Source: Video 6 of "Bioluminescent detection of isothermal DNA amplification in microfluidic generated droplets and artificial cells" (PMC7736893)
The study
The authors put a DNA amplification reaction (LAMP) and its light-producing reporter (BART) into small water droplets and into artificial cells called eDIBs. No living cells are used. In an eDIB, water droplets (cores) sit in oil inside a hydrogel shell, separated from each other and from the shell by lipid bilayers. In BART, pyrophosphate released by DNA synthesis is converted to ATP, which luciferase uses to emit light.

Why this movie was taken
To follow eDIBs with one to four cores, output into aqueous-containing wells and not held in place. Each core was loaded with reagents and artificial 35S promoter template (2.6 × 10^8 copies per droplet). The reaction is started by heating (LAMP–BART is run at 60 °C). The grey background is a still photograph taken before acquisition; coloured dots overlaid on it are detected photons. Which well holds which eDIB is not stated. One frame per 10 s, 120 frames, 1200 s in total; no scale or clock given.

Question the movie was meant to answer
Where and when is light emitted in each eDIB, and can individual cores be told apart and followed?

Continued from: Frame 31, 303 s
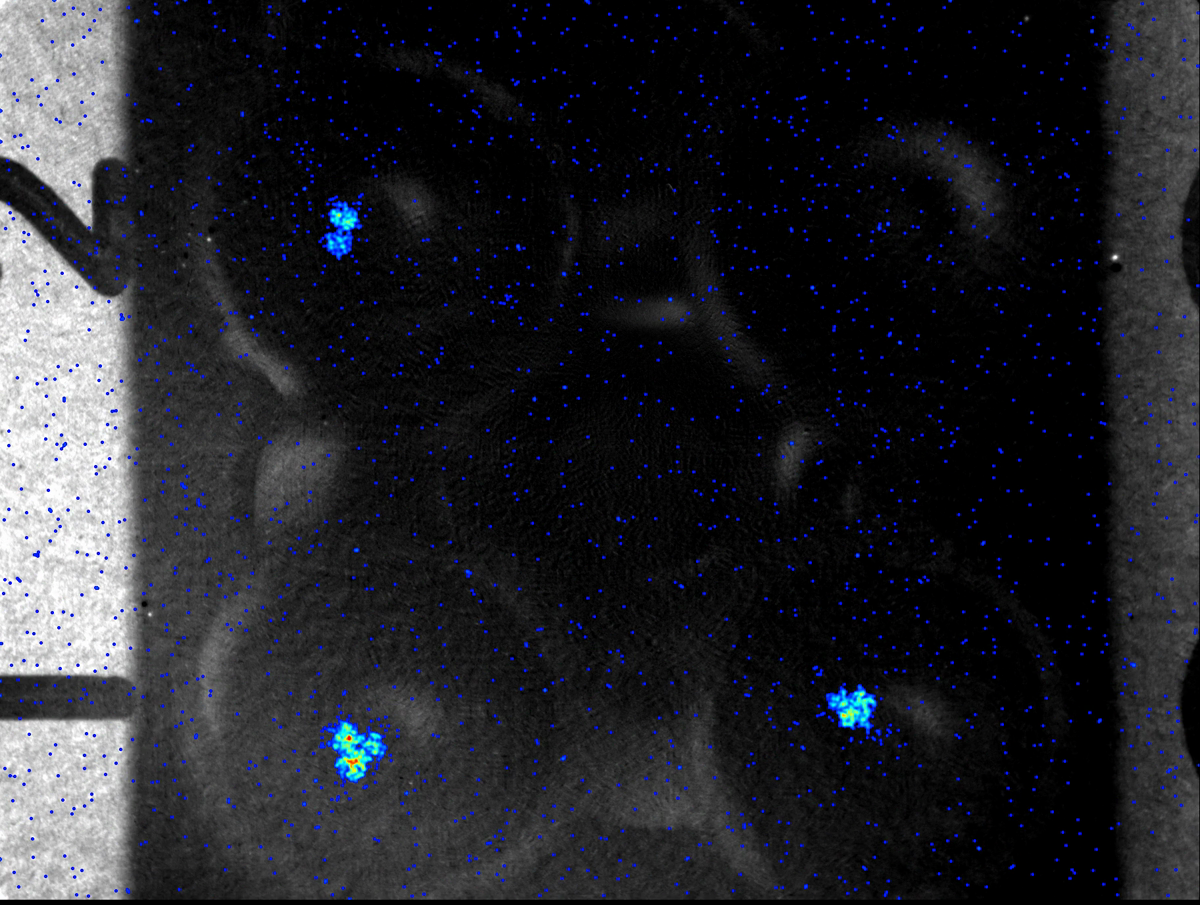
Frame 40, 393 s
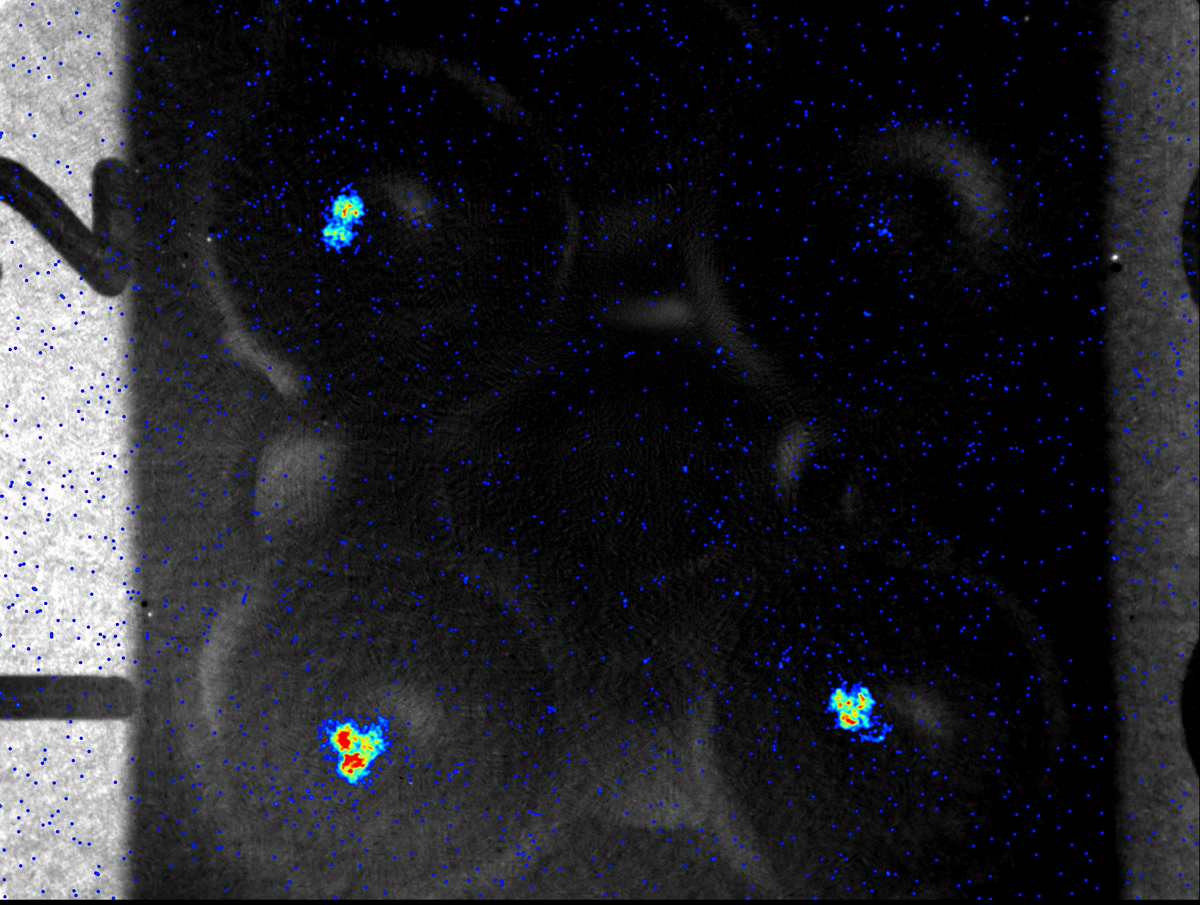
DNA synthesis is probably still accelerating in the three bright eDIBs, with pyrophosphate release feeding luciferase ever more ATP. The lower-left eDIB still leads, and after a brief plateau around 350 to 370 s its two left-hand cores reach their strongest output yet by 393 s, while the right-hand core stays dimmer. With all three holding position, a lasting lag in that core looks more likely, though partial overlap in depth is not excluded.

The upper-left eDIB's two cores, similar earlier, now diverge: the upper one is clearly brighter from 333 s, and the pair barely moves. Separate reactors sharing one shell can therefore differ in output, perhaps through volume, which sets how much light a BART reaction gives (PMC2994769), or through enzyme loading or onset, although optics could contribute.

The lower-right eDIB brightens more slowly and now resolves into about three lobes, probably three cores. A faint patch beside them recurs from 323 s and could be a weak fourth core or scattered light. The upper-right eDIB shows a few more photons at 393 s, too few to call a rise from one frame.

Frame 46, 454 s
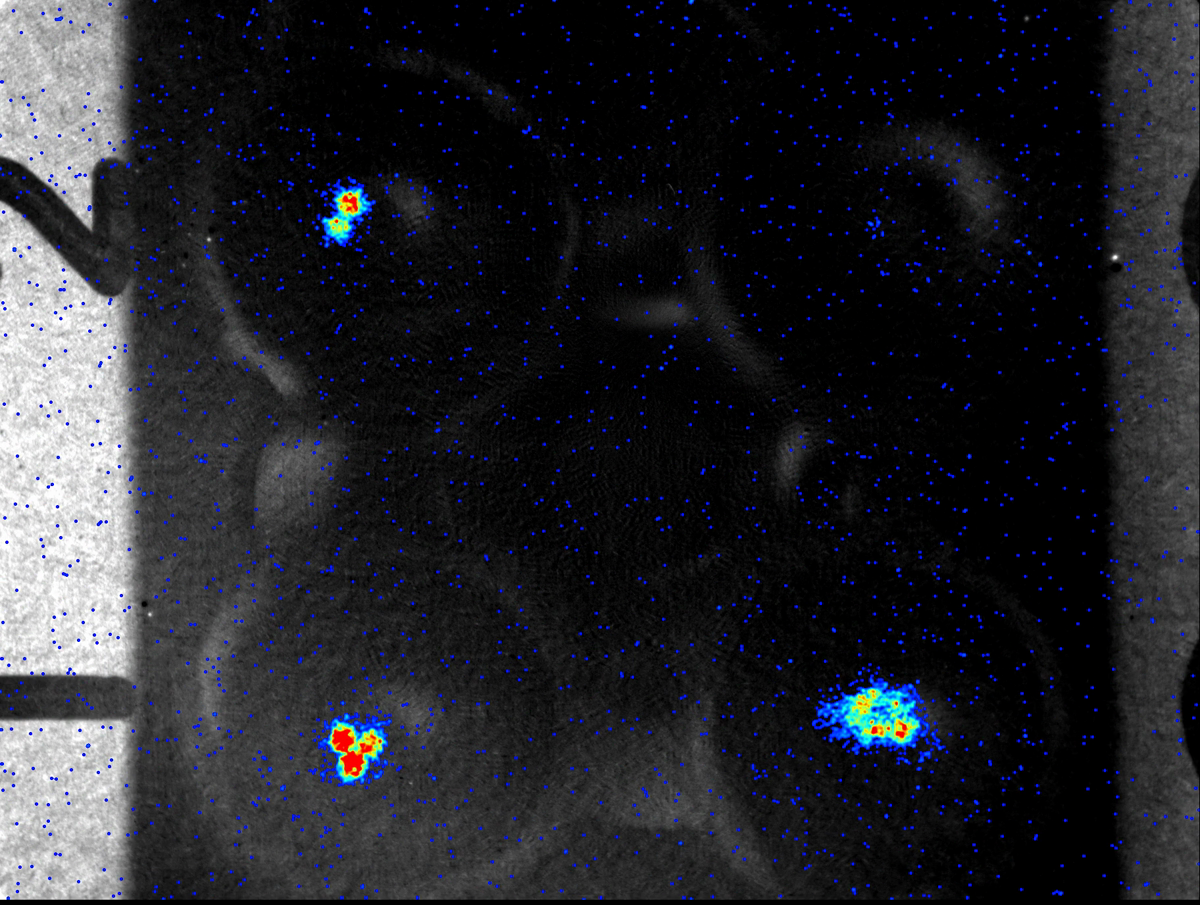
The lower-right eDIB has probably been displaced abruptly. Until 444 s its three cores hold a stable triangle and brighten gradually, but by 454 s their light covers more than twice the area, centred about half a cluster width nearer the middle of the well, with new bright spots and some glow at the old site. Travel or rolling during the exposure would blend old and new positions. The collected light also doubles within one 10 s step, too suddenly for DNA synthesis alone, so the cores may now be less obscured. Rupture, with reagents leaking or cores separating, could also spread the light, although leaked reagents should dilute and fade.

Elsewhere amplification probably continues to accelerate. The lower-left eDIB's right-hand core gains steadily; its two leaders now fill the display's range, so how far it has caught up cannot be judged. The upper-left eDIB's upper core strengthens its lead. The upper-right eDIB flickers strongly, but averaged over this interval its compact spot gives about twice the light it gave between 200 and 350 s. A slow, weak reaction may be starting there, or the core may be coming into better view.

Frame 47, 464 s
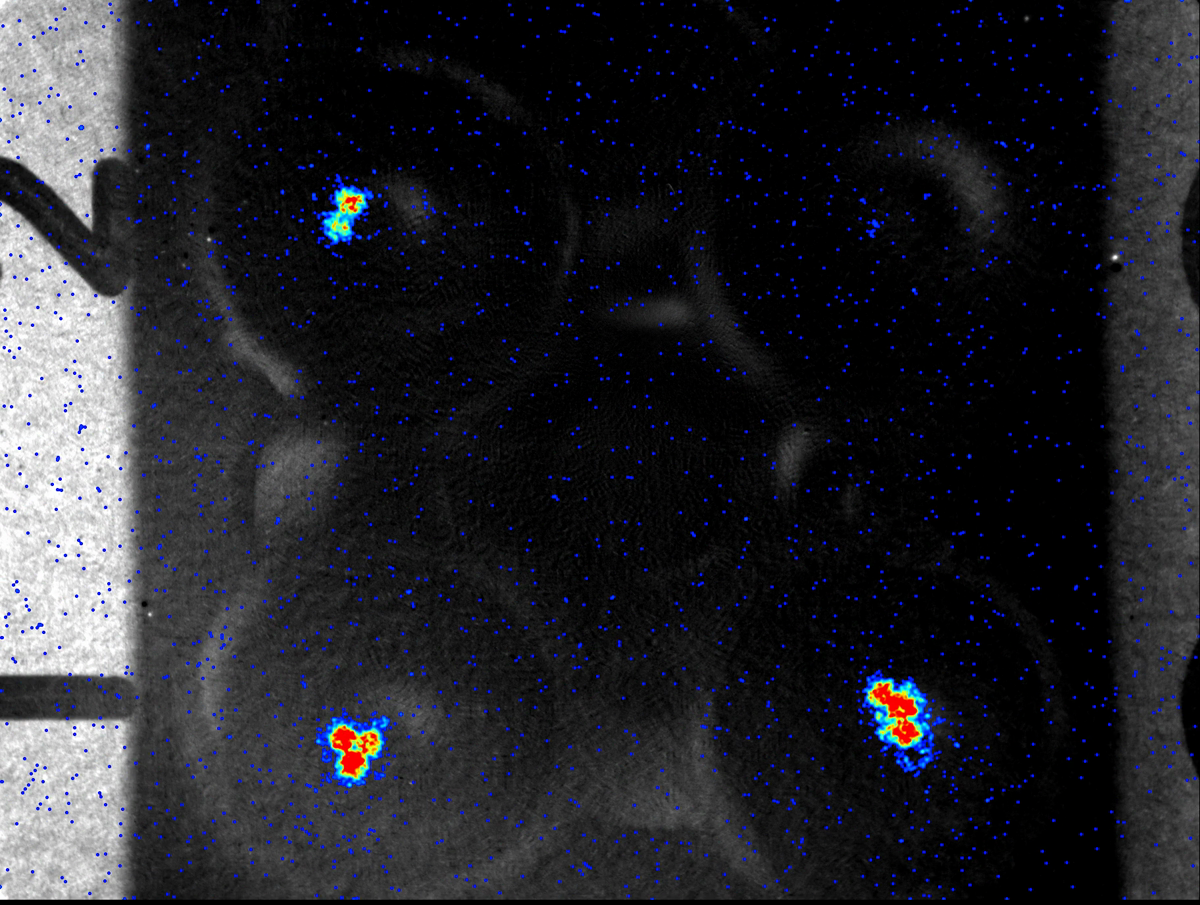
The lower-right eDIB has survived its jolt intact. Its light, smeared across the well at 454 s, is now a compact cluster again, with no glow left across the smear. Leaked reagents would have stayed spread and dimmed, so rupture now looks unlikely; the capsule, or its cores within the oil, probably moved or rolled during the previous exposure and then slowed.

Its three bright lobes now form a bent chain instead of the earlier triangle, as expected if the cores are seen from a new angle or have rearranged. All three are far more intense than at 454 s. Much of that is light no longer being blurred, and better exposure of the cores may add to it, so this is not evidence of a sudden surge in DNA synthesis. A faint patch at the chain's lower end could be the suspected weak fourth core, residual movement or scatter.

In the other three eDIBs, luciferase output changes no more than photon flicker, and the lower-left eDIB's right-hand core still lags.

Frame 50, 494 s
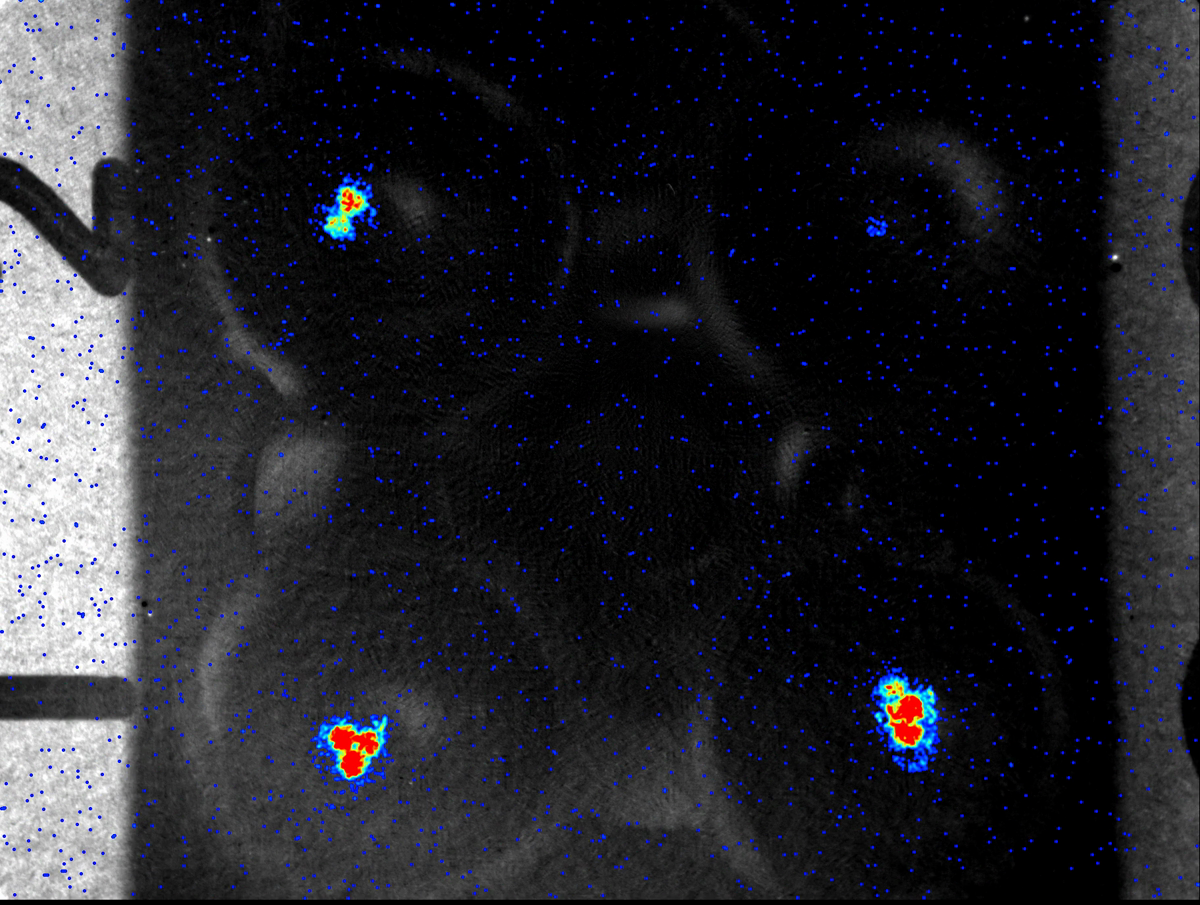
The lower-right eDIB is still turning, but slowly, as if settling after its jolt. Its chain of three lobes swings toward upright by roughly 10° over 30 s. The top core dims steadily as it turns, while the two below stay bright. That core may be running ahead of its neighbours and already past its maximum, or its light may be increasingly obscured or refracted by the oil and neighbouring cores; the turn prevents a choice. The faint patch below the chain persists in every frame, so brief motion blur no longer explains it. Its share of the cluster's light stays near 5%, which suits scattered or refracted light but does not exclude a weak fourth core.

In the lower-left eDIB, the right-hand core strengthens by 494 s without the cluster moving, supporting delayed amplification there. The upper-left eDIB keeps its unequal pair. The upper-right eDIB gives a small, compact photon group at the same spot from 474 s, clearest at 484 and 494 s and about three times its level of 200 to 350 s: probably a weak reaction under way, though a better view of the core could contribute.

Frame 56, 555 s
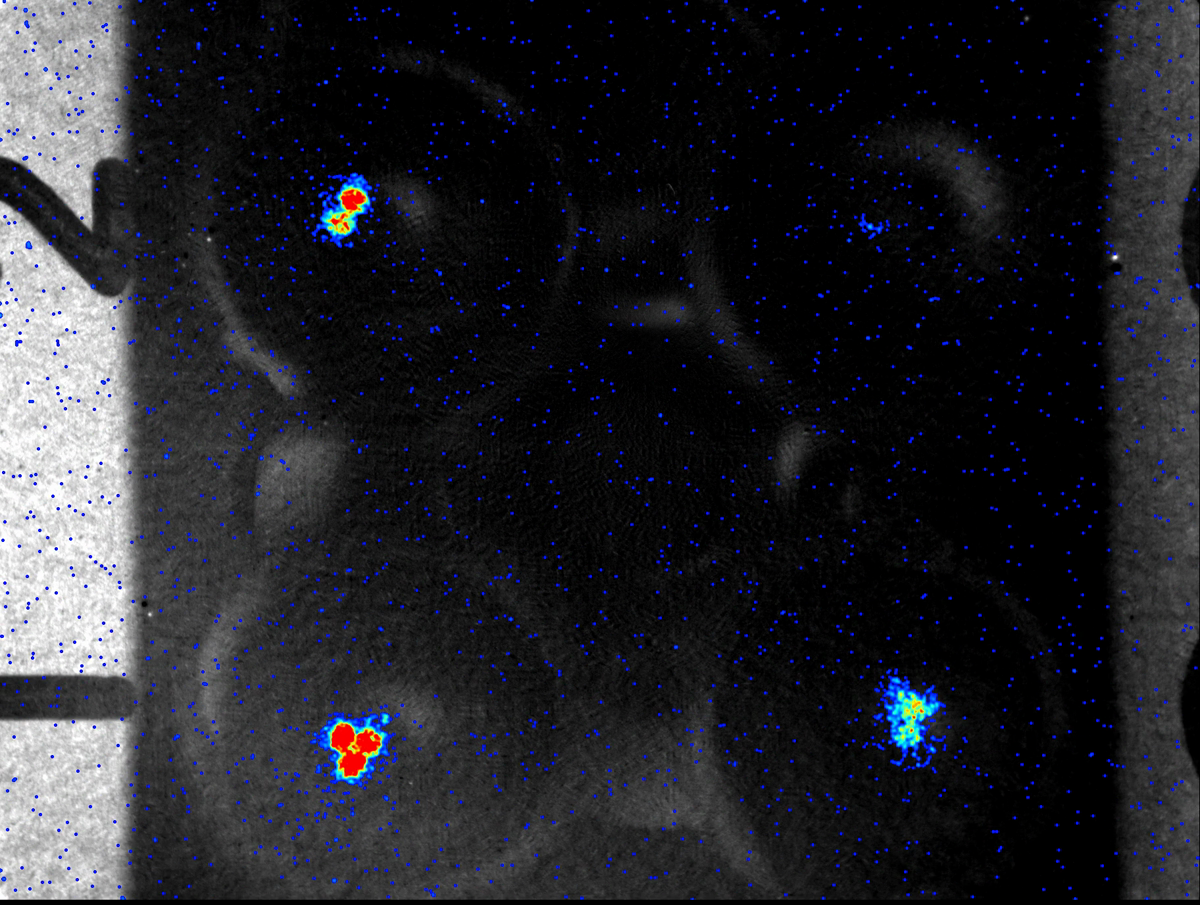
The lower-right eDIB has probably passed its BART peak. From 504 s its two brightest cores fade together, slowly at first and then steeply after 534 s, leaving only weak light by 555 s. The cluster barely moves or spreads, so obstruction or leakage explains this less well than falling luciferase output. In other BART work, light switches off when APS, needed to turn pyrophosphate into ATP, runs out and free pyrophosphate inhibits luciferase (PMC2994769); I infer that here. The top core faded before its two neighbours and could simply have peaked earlier. Damage from the jolt remains possible. The faint patch below the chain fades almost in step with the cores, holding a similar share of the light, so scattered or refracted light now looks likelier than a fourth reactor.

The lower-left eDIB stays bright, with three distinct lobes. Its right-hand core is still gaining, which supports a delayed reaction there, though the leaders fill the display's range and cannot be compared with it. In the upper-left eDIB, the upper core is at its strongest and the lower one also brightens by 555 s, so eDIBs heated together are now at different stages. The upper-right eDIB keeps gaining slowly through photon flicker and is brighter than at any time since the first half minute, which suits a weak, late amplification.

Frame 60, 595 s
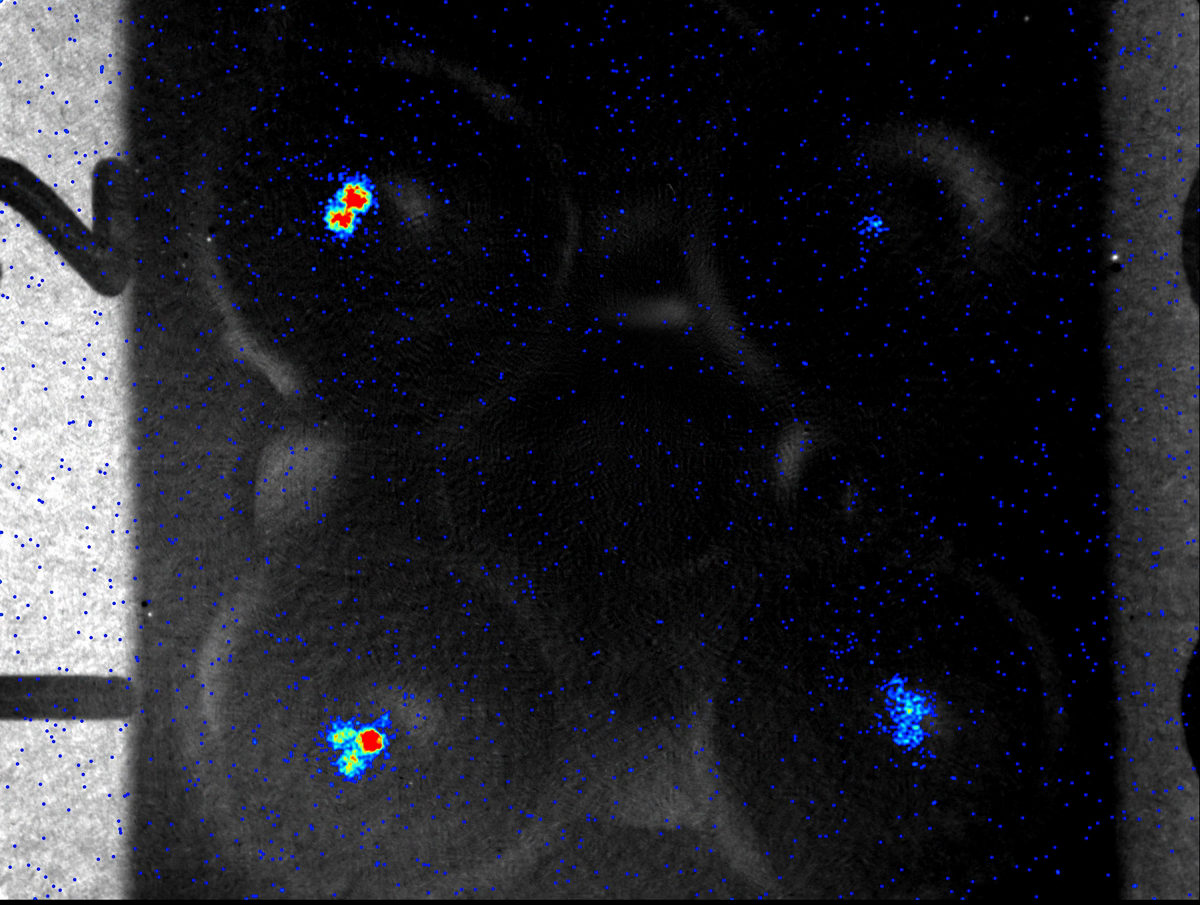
The three cores of the lower-left eDIB are now clearly running on separate clocks. The two left-hand cores, which led throughout, pass their BART peak and fade from about 565 s, losing at least half of their output by 595 s, while the right-hand core, the late starter, stays intense. The cluster holds its position and arrangement, so the fall probably reflects exhausted APS and luciferase inhibition by accumulated pyrophosphate. This order, first up and first down, strongly supports a delayed reaction in the right-hand core and makes overlap in depth an unnecessary explanation. It also suggests the bilayers keep reagents and products from mixing enough to synchronise the cores.

The upper-left eDIB's lower core has strengthened until both are bright, so it too seems to lag its partner. The lower-right eDIB keeps fading, but more slowly, toward a weak residual glow. Because the undisturbed lower-left cores fall in the same way, jolt damage now looks less likely. The upper-right eDIB, still the faintest, climbs to about four times its minimum. Its single compact spot widens only slightly, so one late or weak reactor is a reasonable reading.

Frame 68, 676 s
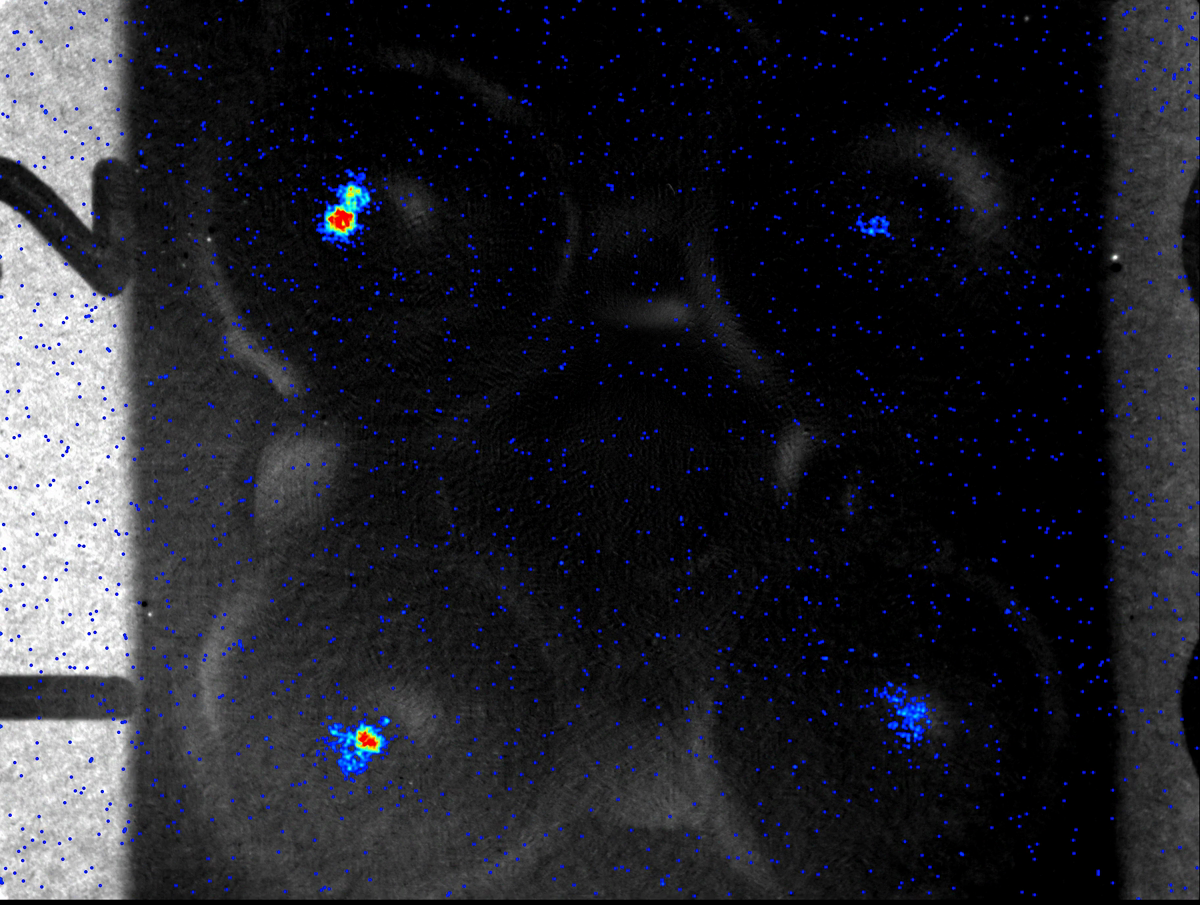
The upper-left eDIB now repeats the sequence seen in the lower-left one: its leading core peaks and collapses while its partner carries on. Both cores stay intense until 645 s, then the upper one drops sharply by 666 s and fades further by 676 s, while the lower one remains near its maximum. The pair keeps its position and orientation, so first up and first down again points to two amplification reactions offset in time, and my earlier allowance for optics is no longer needed.

In the lower-left eDIB, the two early cores sink to a weak residual glow. The late right-hand core stays strong, but its bright centre is smaller by 676 s, perhaps the start of its own decline. The lower-right eDIB loses about half of its remaining light over this interval, so its luciferase is still being shut down, only more slowly than in the main collapse.

The upper-right eDIB reaches its strongest light yet between 655 and 676 s, about five times its minimum though far dimmer than any bright core elsewhere. The slow climb from about 400 s at nearly one spot suggests that this core amplified too. It may be small, since BART light scales with reaction volume (PMC2994769), weakly active or partly hidden.

